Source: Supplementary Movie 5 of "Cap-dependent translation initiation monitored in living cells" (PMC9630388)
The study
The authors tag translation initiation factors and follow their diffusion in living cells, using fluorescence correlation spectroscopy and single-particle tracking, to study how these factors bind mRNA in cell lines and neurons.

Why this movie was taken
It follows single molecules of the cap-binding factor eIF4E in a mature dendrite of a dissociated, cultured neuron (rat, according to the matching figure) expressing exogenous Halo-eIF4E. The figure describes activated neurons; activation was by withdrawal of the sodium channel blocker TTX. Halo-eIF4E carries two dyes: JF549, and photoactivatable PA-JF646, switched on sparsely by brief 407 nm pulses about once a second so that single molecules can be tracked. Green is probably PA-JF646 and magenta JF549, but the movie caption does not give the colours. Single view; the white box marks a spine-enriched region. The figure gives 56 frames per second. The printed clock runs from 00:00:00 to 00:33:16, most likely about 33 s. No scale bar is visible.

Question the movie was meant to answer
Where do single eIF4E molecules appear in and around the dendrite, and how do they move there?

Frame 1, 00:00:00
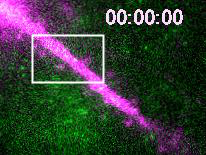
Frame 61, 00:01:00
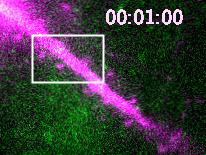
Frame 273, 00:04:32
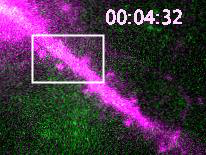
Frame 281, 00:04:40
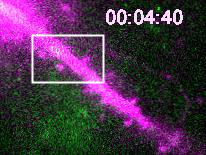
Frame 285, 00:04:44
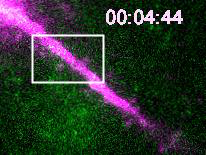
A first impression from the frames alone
One shaft site captures labelled molecules three times, the last arriving by slowing and locking in place. Seen: a PA-JF646 point sits here at the start (about 0.4 s), again from about 1.4 to 3 s with abrupt on and off (clear in frames 115 and 172), and again from about 12 to 20.6 s on the clock (clear in frame 742; later views rest on my denser notes). Before the third dwell a mobile spot moved outward by about a shaft's width and stopped there. Established: free eIF4E of this size would leave such a small area in milliseconds, and single dyes switch off in one step. Inference: a stationary landing site for eIF4E, such as a parked mRNA granule that accepts successive cap-binding proteins. The reuse is more telling than any single dwell, but a sticky structure would do the same, and dwell ends are limited by bleaching.

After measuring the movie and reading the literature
Two neighbouring stopping points, not one reused site
In one nerve-cell branch, three pauses of a labelled protein-synthesis factor that looked like one reused landing site fall on two points about half a micrometre apart; two of the three share a point as far as can be measured, and sticking or blinking could explain that as well as a parked messenger RNA.

The deciding tests of mechanism cannot be run here: there is no mRNA label, no Halo-alone or cap-mutant neuron, and only every fourth frame. What follows concerns three dwells in one dendrite.

All three stops are real: immobile green points with abrupt edges, at frames 1-25, 85-181 and 729 to about 1233, that is at least 0.45, about 1.7 and about 9.0 s. Two of three share a place. Fits put dwells 1 and 3 near (74.6, 59.2) and dwell 2 2.5-2.7 pixels away, about half a micrometre on my by-eye scale. The gap survives four fit windows, background subtraction and matched 7-frame blocks (2.70-2.95 pixels, 3 of 3 blocks), while blocks of dwell 3 lie a median 0.26 pixel from dwell 1, with one as far as 1.56. A sign control shows drift correction would widen the gap. I claim sameness of dwells 1 and 3 only to about 0.15 µm: one measurement put them 0.8 pixel apart. The paper's heat map shows two separate slow dots with the same offset.

The reader's own refutation, dwells at separate places, is thus met for dwell 2.

The arrival is not established. At frame 729 a spot is already at the site with another nearby, and mobile spots continue beside it. An approach-like chain occurs at 729, but also in 10 of 48 frames between 640 and 830. Capture and activation in place are both open.

Return to a place is not special to this dendrite's interior. Pairs of dwells within 2.7 pixels exceed a uniform null inside (4 against 0.29) and outside (5 against 0.22), and at least one other shaft point, near (101,87.5), is reused. With local crowding kept, two pairs within 1 pixel arise in up to 9% of runs. Repeats also appear in silenced and torin-1-treated neurons (3 of 3 movies scored), but those use other labelling and are not controls. The ARC movie was inconclusive.

A single cap exchange does not easily explain dwell 3: the paper's FCS residence is 0.373 s, against about 9 s. A contrast drop near frame 769 may mean a second dye, focus or overlap.

The nearest work is the source paper, which plots these positions as slow and says eIF4E clusters linger near spines. Stationary dendritic mRNA is known. Left over is that one of two adjacent points was occupied twice, about 12.6 s apart; I give a granule taking up successive eIF4E about 0.15-0.18. This is an ordinary, partly mistaken reading of plotted data.

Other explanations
For the dwell 1/3 point:
1. Non-specific sticky point or stuck label, about 0.35. For: repeats outside the visible dendrite. Against: immobile spots are 2-2.7 times denser inside; unlabelled thin processes may lie outside.
2. Parked mRNA or granule accepting successive eIF4E, about 0.18. For: shared place; near-static eIF4E on ARC mRNA in Fig. 6. Against: no mRNA label, 9 s hold, off-dendrite repeats.
3. Chance overlap of independent stops within a hotspot, about 0.17. A null that keeps local crowding (jitter 2 px) gives 2 or more pairs within 1 px in 9% of runs; jitter 3 px 3%, 5 px 1%. So chance is unlikely if stops are spread out, not excluded if they are locally crowded.
4. Immobile Halo-eIF4E oligomer with dyes activated in turn, about 0.15. For: the intensity drop. Against: dwell 3 is never brighter than dwell 2.
5. One fluorophore dark for about 12.6 s, about 0.15. For: same place. Against: long gap, possible two-level dwell 3.

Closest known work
PMC9630388 (source; passages and Figs 5, 6 opened) is nearest: same dendrite and molecule, slow clustered eIF4E plotted. Left over: that one of two adjacent points was occupied twice, about 12.6 s apart, which is not stated.
PMC8020670 (opened, passages): dendritic mRNAs mostly confined, about 6% of confined ones stationary; mRNA only, no eIF4E.
PMC10914971 (opened, passages): most dendritic mRNA granules confined to under 0.5 µm; no initiation factor.
PMC5744441 (abstract only): eIF4E granules in neuronal processes, not single-molecule arrivals.
Seven searches returned no report of successive eIF4E dwells at one dendritic site.

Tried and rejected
Drift as cause of the gap: rejected, with a sign control. Magenta display rescale near 565-569 creating dwell 3: rejected, dwell 3 starts at 729. Tying onsets to the activation pulse: no 56-frame rhythm detectable in the compressed movie, with no positive control, so not informative. Detector normalised to local noise replaced by absolute thresholds. At r 0.5 px no dendritic pair was found (0 against 0.01-0.06 expected), so I dropped an earlier claim of agreement within 50 nm. Movies 2-4 as activity controls: unusable. Movie 7: the one stationary ARC spot had bright eIF4E in 4.6% of frames, and the brightest recurrent eIF4E spot lay about 7 px away with panel registration unchecked; inconclusive.

